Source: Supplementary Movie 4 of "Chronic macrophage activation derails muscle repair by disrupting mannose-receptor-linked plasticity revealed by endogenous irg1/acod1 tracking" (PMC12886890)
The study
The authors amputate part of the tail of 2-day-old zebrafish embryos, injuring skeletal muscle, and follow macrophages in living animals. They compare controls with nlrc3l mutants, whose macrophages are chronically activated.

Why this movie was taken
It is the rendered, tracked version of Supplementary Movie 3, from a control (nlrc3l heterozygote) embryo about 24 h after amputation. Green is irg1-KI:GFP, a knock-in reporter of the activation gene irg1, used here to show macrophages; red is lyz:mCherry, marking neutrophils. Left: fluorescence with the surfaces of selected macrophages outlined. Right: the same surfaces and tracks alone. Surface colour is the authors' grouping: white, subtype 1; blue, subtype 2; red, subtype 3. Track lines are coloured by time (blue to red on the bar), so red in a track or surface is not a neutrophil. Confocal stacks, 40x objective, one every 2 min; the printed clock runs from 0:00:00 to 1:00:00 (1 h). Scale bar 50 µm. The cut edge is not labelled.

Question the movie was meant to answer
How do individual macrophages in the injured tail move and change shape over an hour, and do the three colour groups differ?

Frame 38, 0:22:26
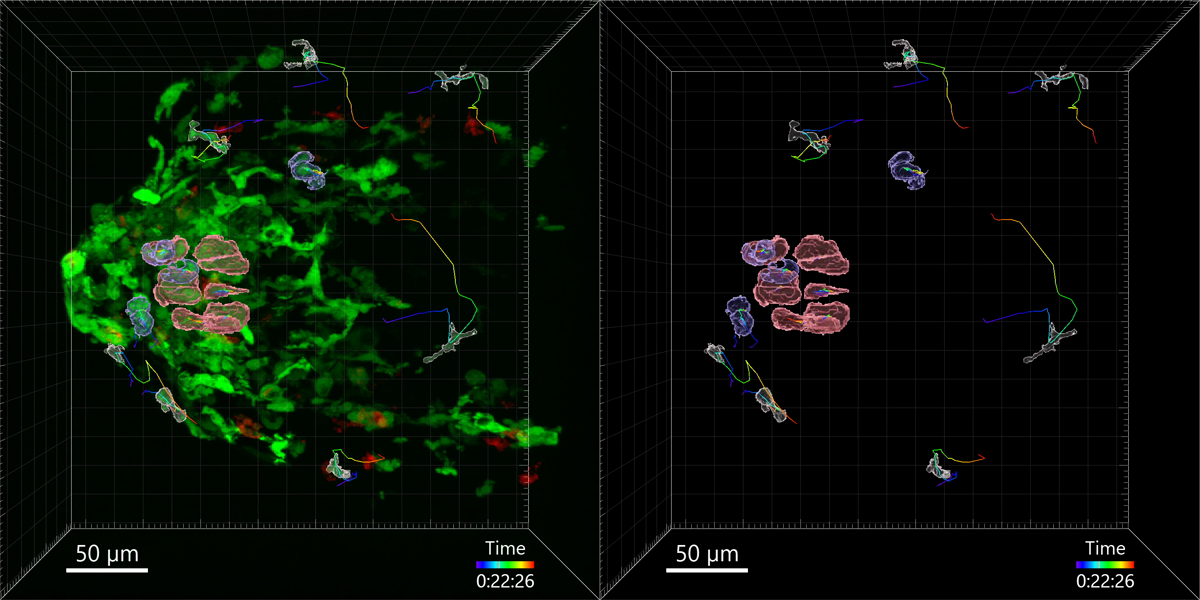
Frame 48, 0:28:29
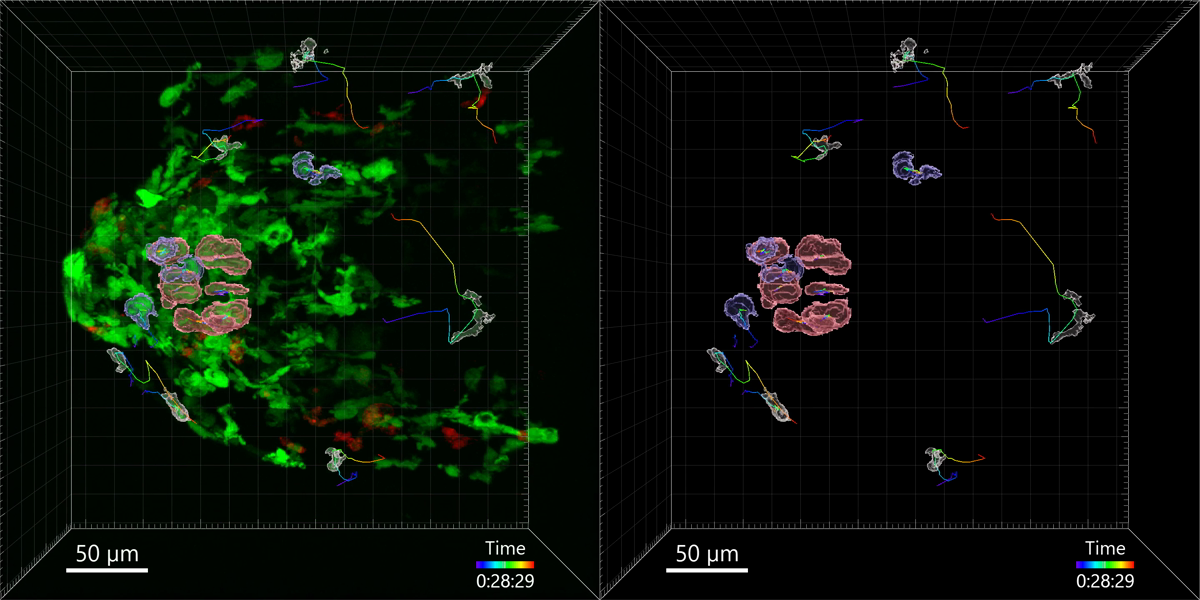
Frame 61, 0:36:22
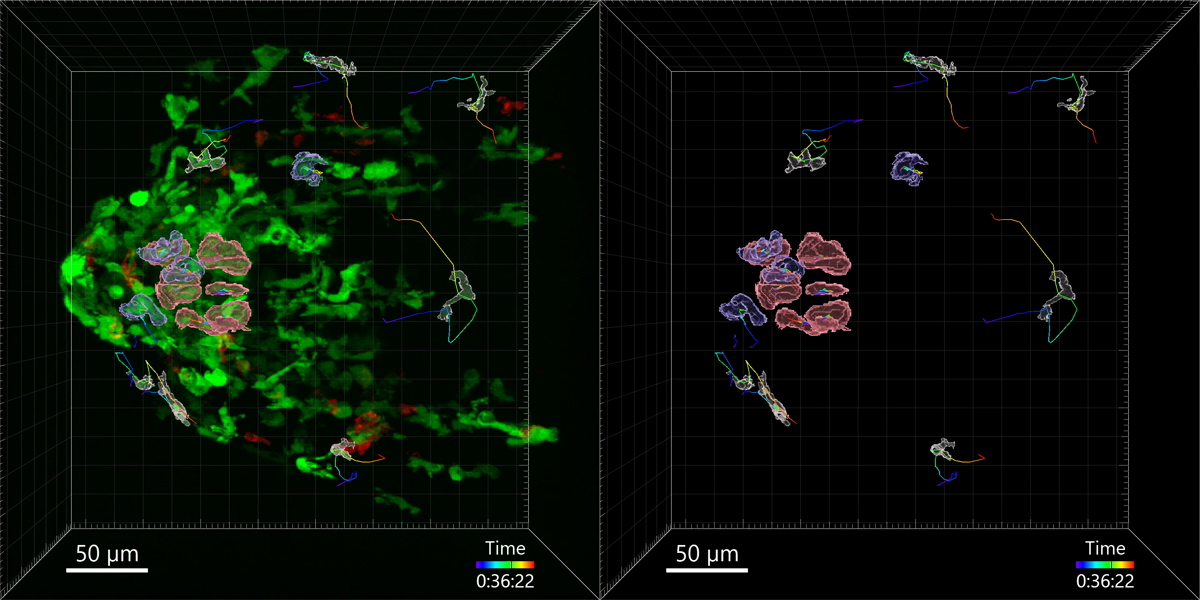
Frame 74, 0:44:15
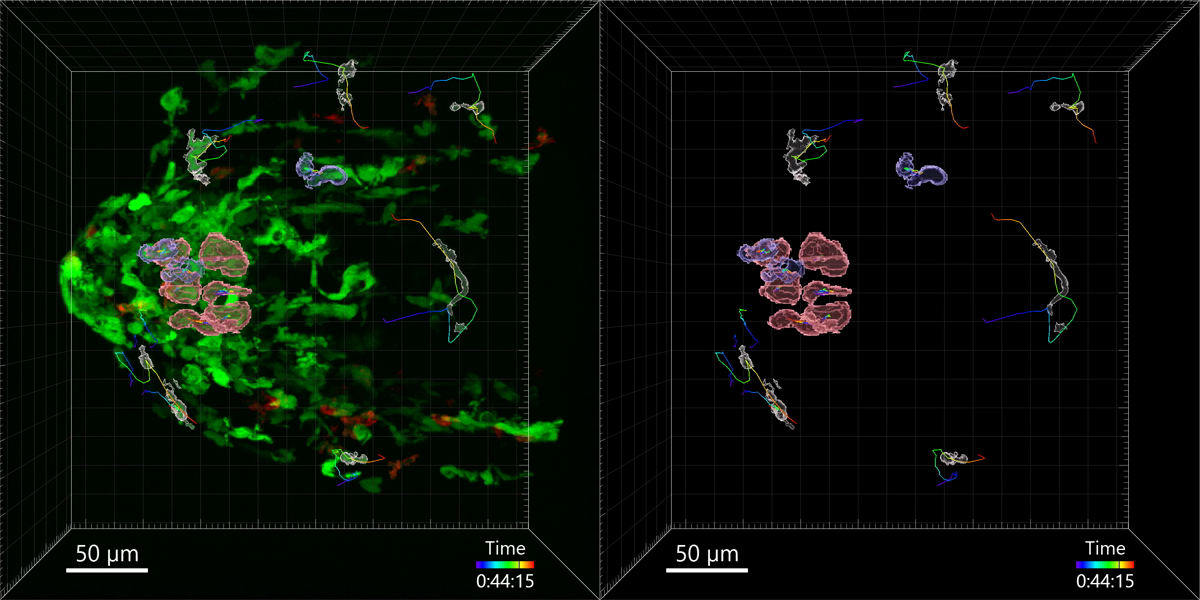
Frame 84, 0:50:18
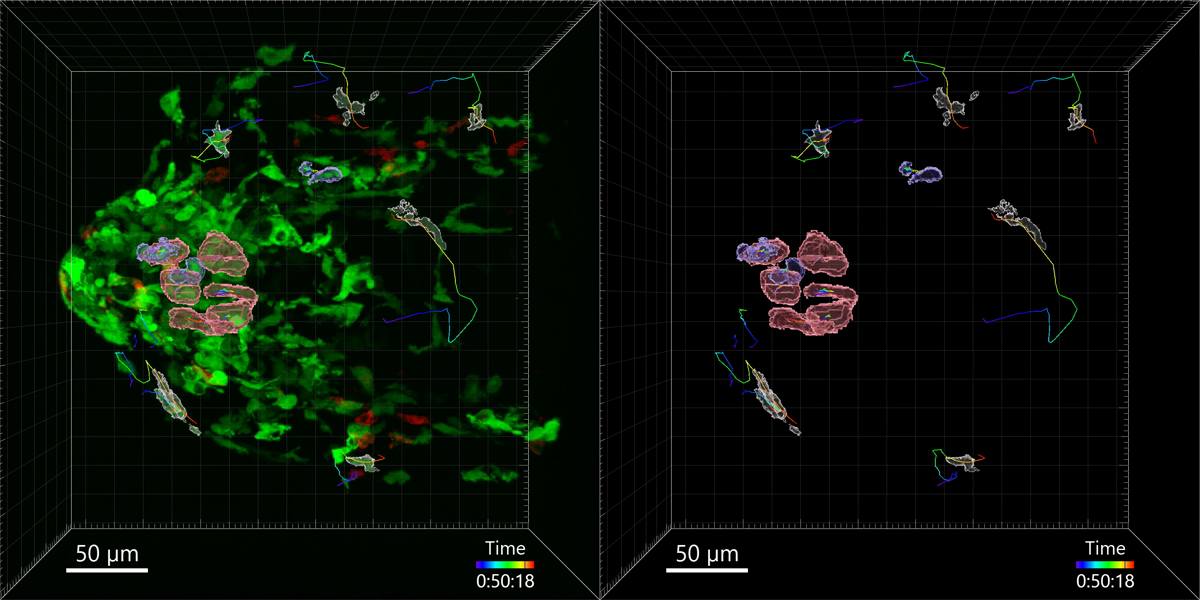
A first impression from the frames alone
Neutrophils form a tight cluster around one irg1-positive macrophage and disperse within minutes. Scattered lyz:mCherry cells converge on one spot by about 0:34, form a dense patch about 25 µm long around irg1 signal, stretch out by 0:36 and have broken up by about 0:38. Zebrafish neutrophil swarms are known, but at about 24 h after injury such a short one suggests a small local trigger (a dying cell or rupturing debris) and a fast stop, perhaps by macrophage cloaking or engulfment of the source. The background does not mention it. The trigger and the stop mechanism are inference; overlap in a projection could exaggerate the tightness.

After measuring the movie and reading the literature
Brief neutrophil huddle near a tail wound
In one zebrafish about a day after tail amputation, neutrophil signal piled up for two successive images (about 4 minutes) where neutrophils and activated macrophages already overlapped, then part of it left; chance crossing in a flattened image is not excluded, and short-lived neutrophil clusters at tail wounds are already known.

What decides the first reader's claim, whether the neutrophils meet at one depth and head for one point, cannot be tested in these flattened movies. The partial test that could be run, on inward movement, came out against it. What remains is one event in one of three animals with marked neutrophils.

Something is visible. Movie 4 shows each 2-min stack three or four times, so the dense patch rests on two stacks. In unrendered Movie 3, red area within 18 um of the focus reads 1811, 1593, 2653, 2322, 1357 px from 30 to 38 min, while the ring outside falls to 2 px at 34 min and returns to 912 by 38. It is the fullest patch between 20 and 60 min, about four or five neutrophils by area.

It is less special than it looks. Ranking every place and time by matched gain and loss, the 32-34 min inward step scores 507 px and misses the movie's top ten (673-1049 px); only the 36-38 min dispersal ranks first. The centre gains twice what the ring loses, so spreading or cells from other depths contribute. Reshuffling whole red objects matches the density in 0.4-1.1% of frames, borderline over 21. The mutant shows larger fluctuations in its crowded neutrophil bands.

The description also needs correcting. The site held neutrophils overlapping irg1 signal from 20 min, then a dim rounded dome. The tracked subtype 1 macrophage sits at the edge. Red remains at 38-48 min beside a round green cell, so dispersal is partial. Green there rises slowly from 28 to 60 min, without a step.

My ranking: chance overlap of busy neutrophils 0.4, a true micro-cluster 0.35, neutrophils spreading over a rounded body 0.23, artefact 0.02. Neither trigger nor stop mechanism is tested. Wild type at 48 h shows no clear equivalent, and there is no second 24 h control.

The paper counts neutrophils and notes they intermix with macrophages, but Figs 4 and 5, Supplementary Figs 11-13 and the passages read show no swarm. Brief clusters under an hour are already described in 14% of zebrafish larvae within 6 h of tail transection, and Cxcr1/Cxcr2 trafficking offers a dispersal route needing no macrophage. Only the later time and the irg1-positive cells at the site would be new. Raw stacks from several controls, with a cell-death dye, would settle it.

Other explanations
(a) A true transient neutrophil micro-cluster, about 4-5 cells, in 3D contact and drawn by a common local cue: 0.35. FOR: peak density, emptied ring at 34 min, strongest dispersal step in the movie, red processes reaching the focus at 32 min; known behaviour at zebrafish tail wounds. AGAINST: ordinary inward step, borderline null, n = 1, no depth.
(b) Mainly one or a few neutrophils spreading, swelling or wrapping a rounded irg1+ cell or remnant, or mCherry inside a macrophage: 0.23. FOR: dim dome and ring shapes, inner gain twice the ring loss. AGAINST: separate red cells move away by 38 min and red returns to the rings.
(c) Rendering or repeated-frame artefact: 0.02. It appears in distinct stacks of Movie 3, with no jump in global frame difference.
Untested whichever is right: a dying cell or debris as trigger; macrophage cloaking or engulfment as the stop. A round irg1+ cell with red attached afterwards is compatible, not evidence.

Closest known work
Nearest: PMC8298094 (opened, passages). Zebrafish tailfin transection, first 6 h: 14% of larvae form transient neutrophil clusters (<1 h) that form and dissipate repeatedly; persistent swarms form around a rounded pioneer neutrophil, some with balloon-like structures. Same: larval tail injury, brief cluster, dispersal. Differs: here about 24 h and muscle amputation, with irg1+ cells at the spot; the dome cannot be identified as their balloon. Left as new: only the later time and the irg1+ cells at the site, in one animal.
PMC7372224 (opened, passages): swarming after laser wounds in zebrafish; cites macrophage cloaking and leaves termination open. Differs: acute laser wound.
PMC6856356 (opened, opening passages): Cxcr1 promotes clustering and Cxcr2 dispersal of zebrafish wound neutrophils; a neutrophil-intrinsic stop, no macrophage needed.
PMC8648768 (listing only) and PMC6124908 (listing only): swarm self-limitation, and macrophage efferocytosis in zebrafish; not opened.

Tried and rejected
Repeated-frame artefact: rejected. Watershed-piece null (p near 0): rejected as too lenient, its units (median 26 um2) are smaller than a cell; whole-component null is weaker. Fixed density threshold across movies: rejected, the mutant is brighter and denser in red; replaced by excess over each location's median. First Movie 2 search fell on the haematopoietic tissue; repeated without it. Movie 3 frames 1-10 left out of these tests because of printed labels, so ranks refer to 20-60 min only; fullest windows in frames 1-4 were 1547-1712 px, still below the peak. The ranking of matched in/out exchange was run on checking and lowered the cluster reading from 0.6 to 0.35; it uses fixed radii and searches all centres, so it is a coarse test. Tracking individual neutrophils not attempted: identities ambiguous at 2-min spacing. Searches for neutrophils swarming round a macrophage at a zebrafish wound gave no direct match, a limited search.

